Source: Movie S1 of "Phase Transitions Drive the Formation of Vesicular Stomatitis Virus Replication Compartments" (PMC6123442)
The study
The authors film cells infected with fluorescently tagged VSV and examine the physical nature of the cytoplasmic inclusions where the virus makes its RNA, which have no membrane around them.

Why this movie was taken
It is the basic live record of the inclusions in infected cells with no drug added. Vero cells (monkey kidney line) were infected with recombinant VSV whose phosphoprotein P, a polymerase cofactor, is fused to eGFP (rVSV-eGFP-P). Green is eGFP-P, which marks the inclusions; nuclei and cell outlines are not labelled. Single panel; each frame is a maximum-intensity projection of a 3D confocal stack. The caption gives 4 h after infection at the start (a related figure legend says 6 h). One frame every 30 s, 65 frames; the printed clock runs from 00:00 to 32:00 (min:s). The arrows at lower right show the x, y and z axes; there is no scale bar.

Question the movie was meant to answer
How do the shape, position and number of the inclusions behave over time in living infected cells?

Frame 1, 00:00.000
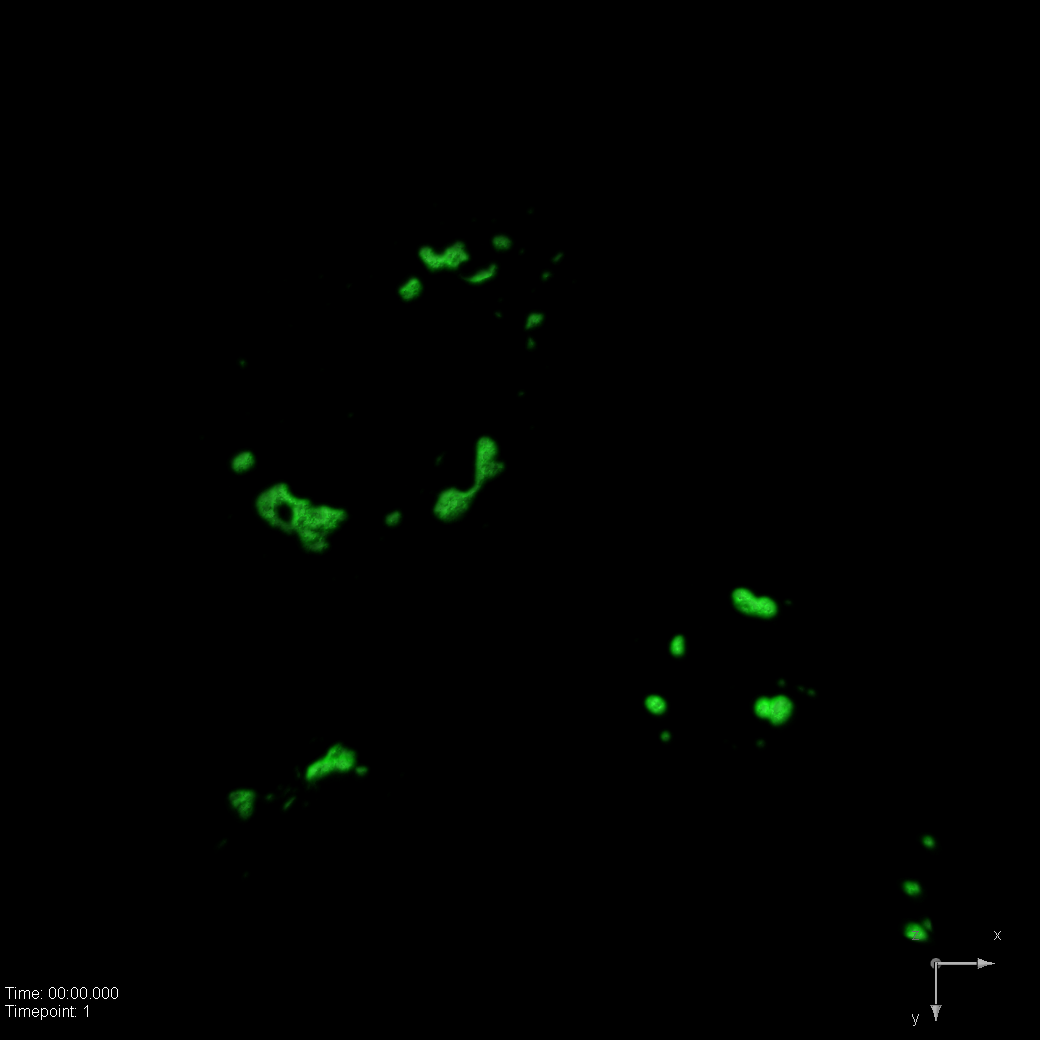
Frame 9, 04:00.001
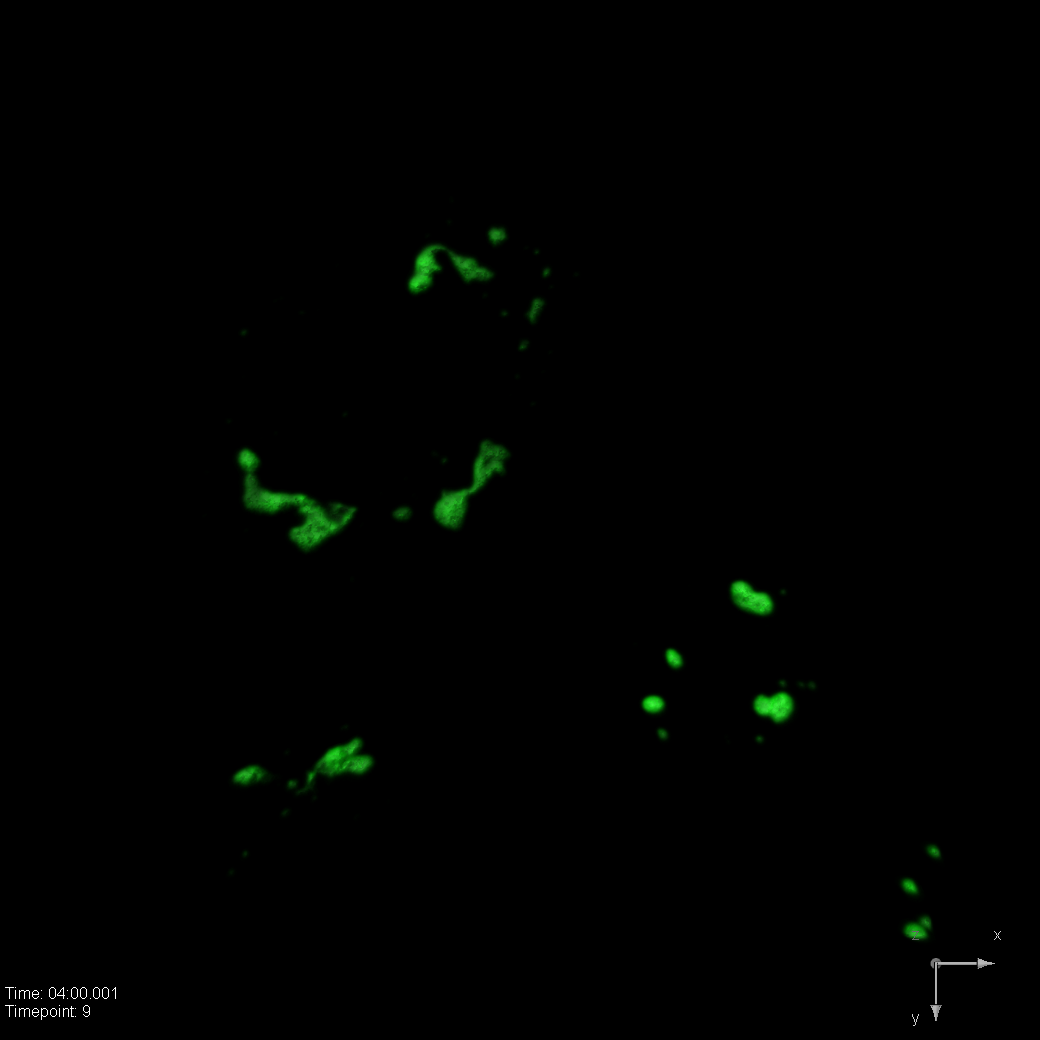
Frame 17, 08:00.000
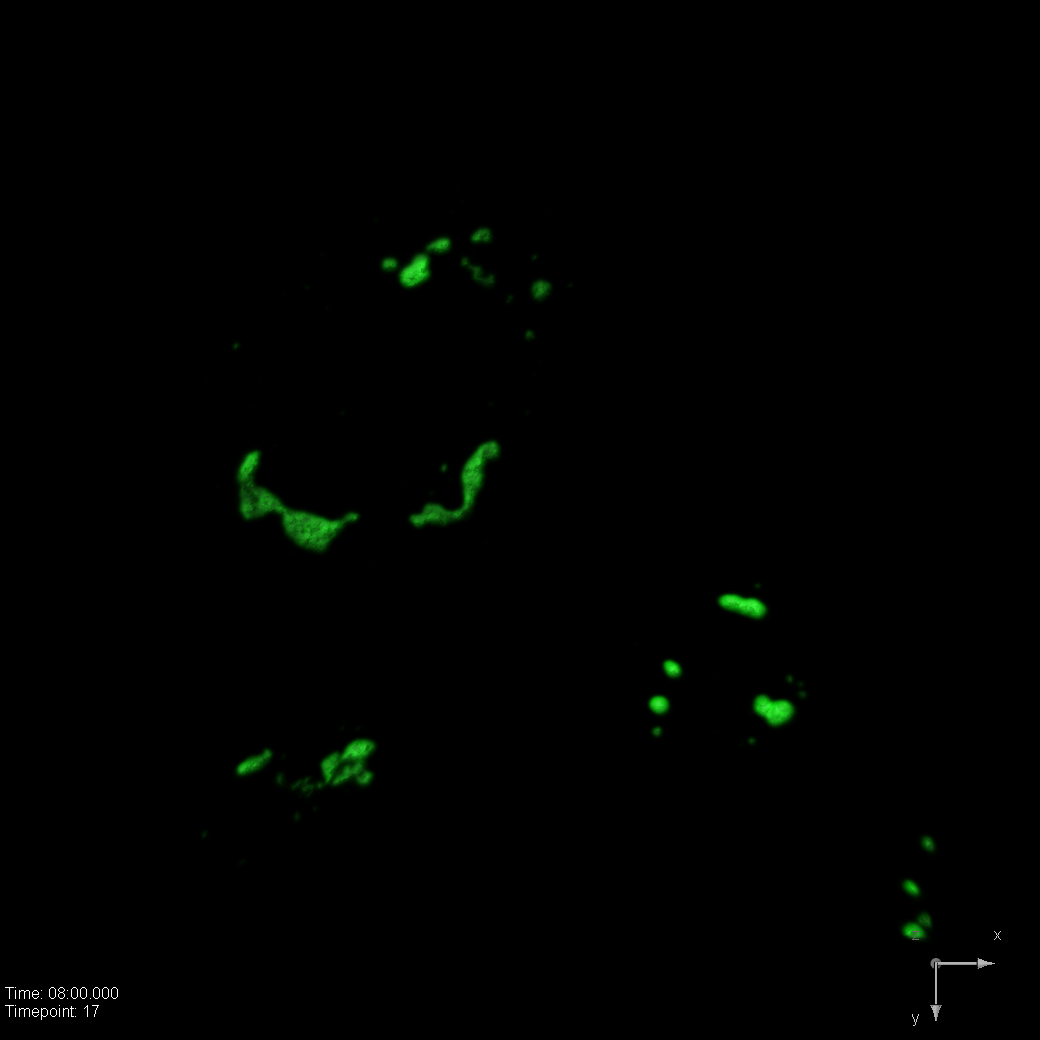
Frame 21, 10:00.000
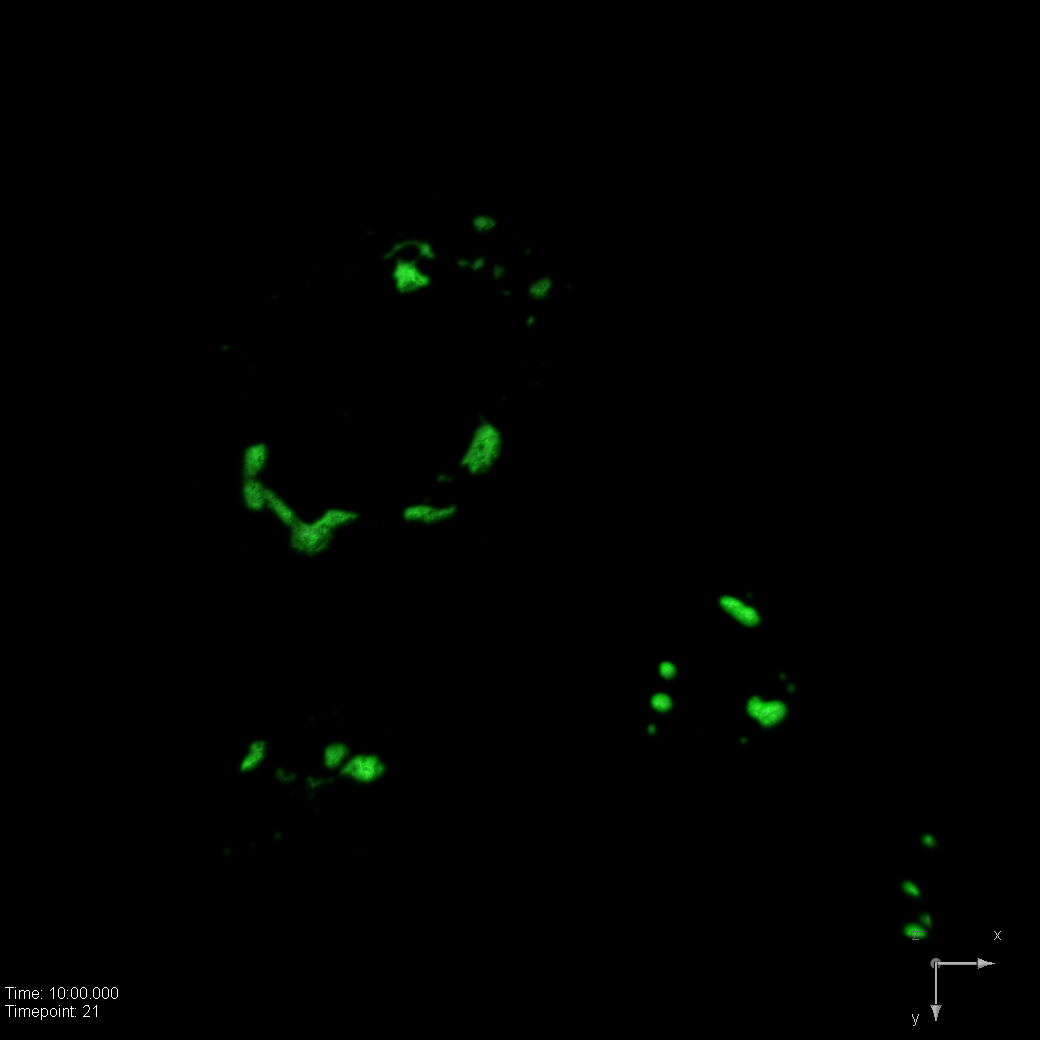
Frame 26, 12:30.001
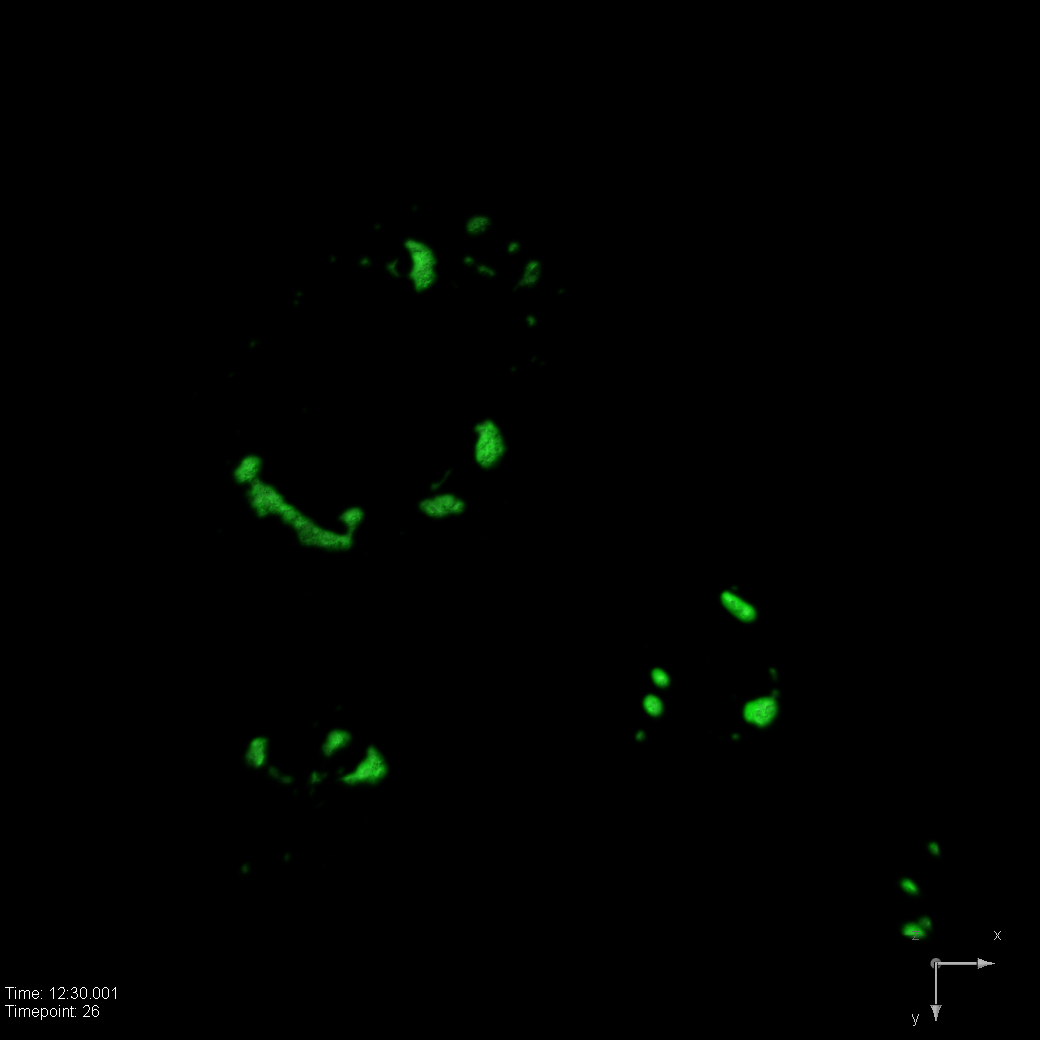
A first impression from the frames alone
A thin neck outlives the rounding time of the same material. The dumbbell keeps a thin neck from 0:00 to about 9:00. Once the neck breaks (9:30-10:00), the upper lobe is a compact oval within about one frame interval, and other tails in this cell retract within a minute or so. In a simple liquid, a thin thread should neck off faster than a thicker body rounds up, so the two time scales conflict. Possible explanations are viscoelastic material (long N-coated RNA could bear tension), a neck confined or coated by membrane or cytoskeleton, or steady inflow from the lobes. The notes invoke cellular forces but do not address this mismatch; pulling alone normally thins a liquid thread.

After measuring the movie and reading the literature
Viral droplet's neck changes before it snaps
In the one droplet measured, the bridge between two parts did not stay thin for nine minutes: it was moderately narrow for about five minutes, thickened, was then drawn into a fine thread and parted within about a minute; the movie cannot tell what controls these times.

VSV inclusions in this movie are constantly stretched, joined and broken. The first reader saw a dumbbell whose thin neck lasted nine minutes, while the freed lobe became compact within one frame, and argued that a simple liquid should do the reverse. The mechanism cannot be tested here: only projections at 30 s are released, with no cytoskeleton or ER marker.

The dumbbell is real, but in this one inclusion (1 of 1) there is no single long-lived thin neck. Its narrowest width is 7-10 px in the first ten frames, 11-14.5 px from 5:00 to 7:30, 8-10 px just after, and 2 px at 9:00; it is parted by 9:30-10:00. Half-height profiles agree, and the narrow point moves before the break. At about 0.1 um per pixel (estimated from Fig. 1d), the early neck is near 1 um and the final thread near the resolution limit. In 3 of 3 bodies I could follow, necks of 4 px or less lasted at most about 1.5 min: two broke, including the inclusion apparently printed in Fig. 1d, and one thickened again.

The fast rounding is overstated too. The upper lobe becomes compact in 30 s (solidity 0.71 to 0.95) but remains oval for four minutes, and the lower lobe is round only at 16:00. Both are still being pulled.

Several results go against a simple dismissal. The early neck is flat for 4.5 min, neither filling nor pinching. It exceeds pi times its width in two of ten early frames, when pinching would be expected. The large left body also keeps a 4-11 px bridge for minutes. In Fig. 1c an undrugged pair compacts within 60-90 s of touching. In contrast, two nocodazole-treated pairs in Movie S2 remain elongated for 10-19 min; one neck filled from 12 to 21 px over nine minutes, and Fig. 2c looks similar. The intrinsic rounding time is therefore unsettled, and a weaker mismatch survives.

The paper already says that pulling forces stretch inclusions, which split and whose ends collapse into rounded surfaces. Rabies and influenza inclusions fuse and deform in related ways, and VSV inclusions are partly confined by actin.

I favour repeated stretching and refilling by cellular forces (about 60%, inferred). Viscoelasticity, confinement and rotation of a flattened neck remain possible. The event is in the source paper; what is left is one neck-width trace that corrects the nine-minute reading.

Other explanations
1. Viscoelastic material (e.g. long N-coated RNA bearing tension). For: points (a), (b) and (d) above; 30 s compaction after the break. Against: necks of 4 px or less last no more than about 1.5 min; the focal neck widens under the same supposed tension; confinement beside the nucleus would also keep S2 bodies elongated. About 15%; untested.
2. Neck coated or confined by ER or cytoskeleton. For: flat width for 4.5 min. Against: width and position later change. No marker. About 12%; untested.
3. Projection: a flattened neck turning, a sheet on edge, or depth overlap. Stacks had 0.37 um z-steps but only projections are released. Continuous change and final parting argue against mere overlap. About 13%; untested.
4. Steady inflow from the lobes: not separated from the favoured account.

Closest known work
PMC6123442 (opened; source, nearest): pulling, fission and end collapse in the same movie. Left as new: only the neck-width trace of one dumbbell and the correction that its neck re-thickens.
PMC5498545 (passages read): rabies Negri bodies fuse and round in frames 5-10 s apart and deform reversibly; necks not discussed in the passages read. That is faster than the VSV S2 pairs.
PMC6456594 (passages read): influenza inclusions show fission and fusion greatly reduced by nocodazole, and regain a round shape after them; different virus.
PMC10939199 (passages read): VSV inclusion bodies are irregular and confined partly by actin; mobility, not necks.
PMC9611572 (search abstract only, not opened): theory of viscoelastic thread thinning.

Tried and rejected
Repeated frames, bleaching and saturation: rejected as causes (neck peaks 34-154 of 255). Single-threshold artefact: three thresholds and FWHM agree in order. An automatic narrow-neck scan flickers with threshold and is not a lifetime census; it shows the large left body with bridges of 8-10 px in frames 6-9, 4 px in frames 10-12 and 10-11 px in frames 13-16, i.e. another long connection that I had not counted at first. A script crash cut off the S2 right pair; rerun in a check. S5 (about 1 frame/s): bodies split within tens of seconds by eye, but blur prevents width measurement and recoil was not measured. The main-movie right-cell pair kept being deformed (AR 1.2-2.8), giving no relaxation time. Withdrawn from my first draft: that the time-scale conflict disappears, that whole-body rounding generally takes many minutes, and that the early neck was never longer than three times its width.

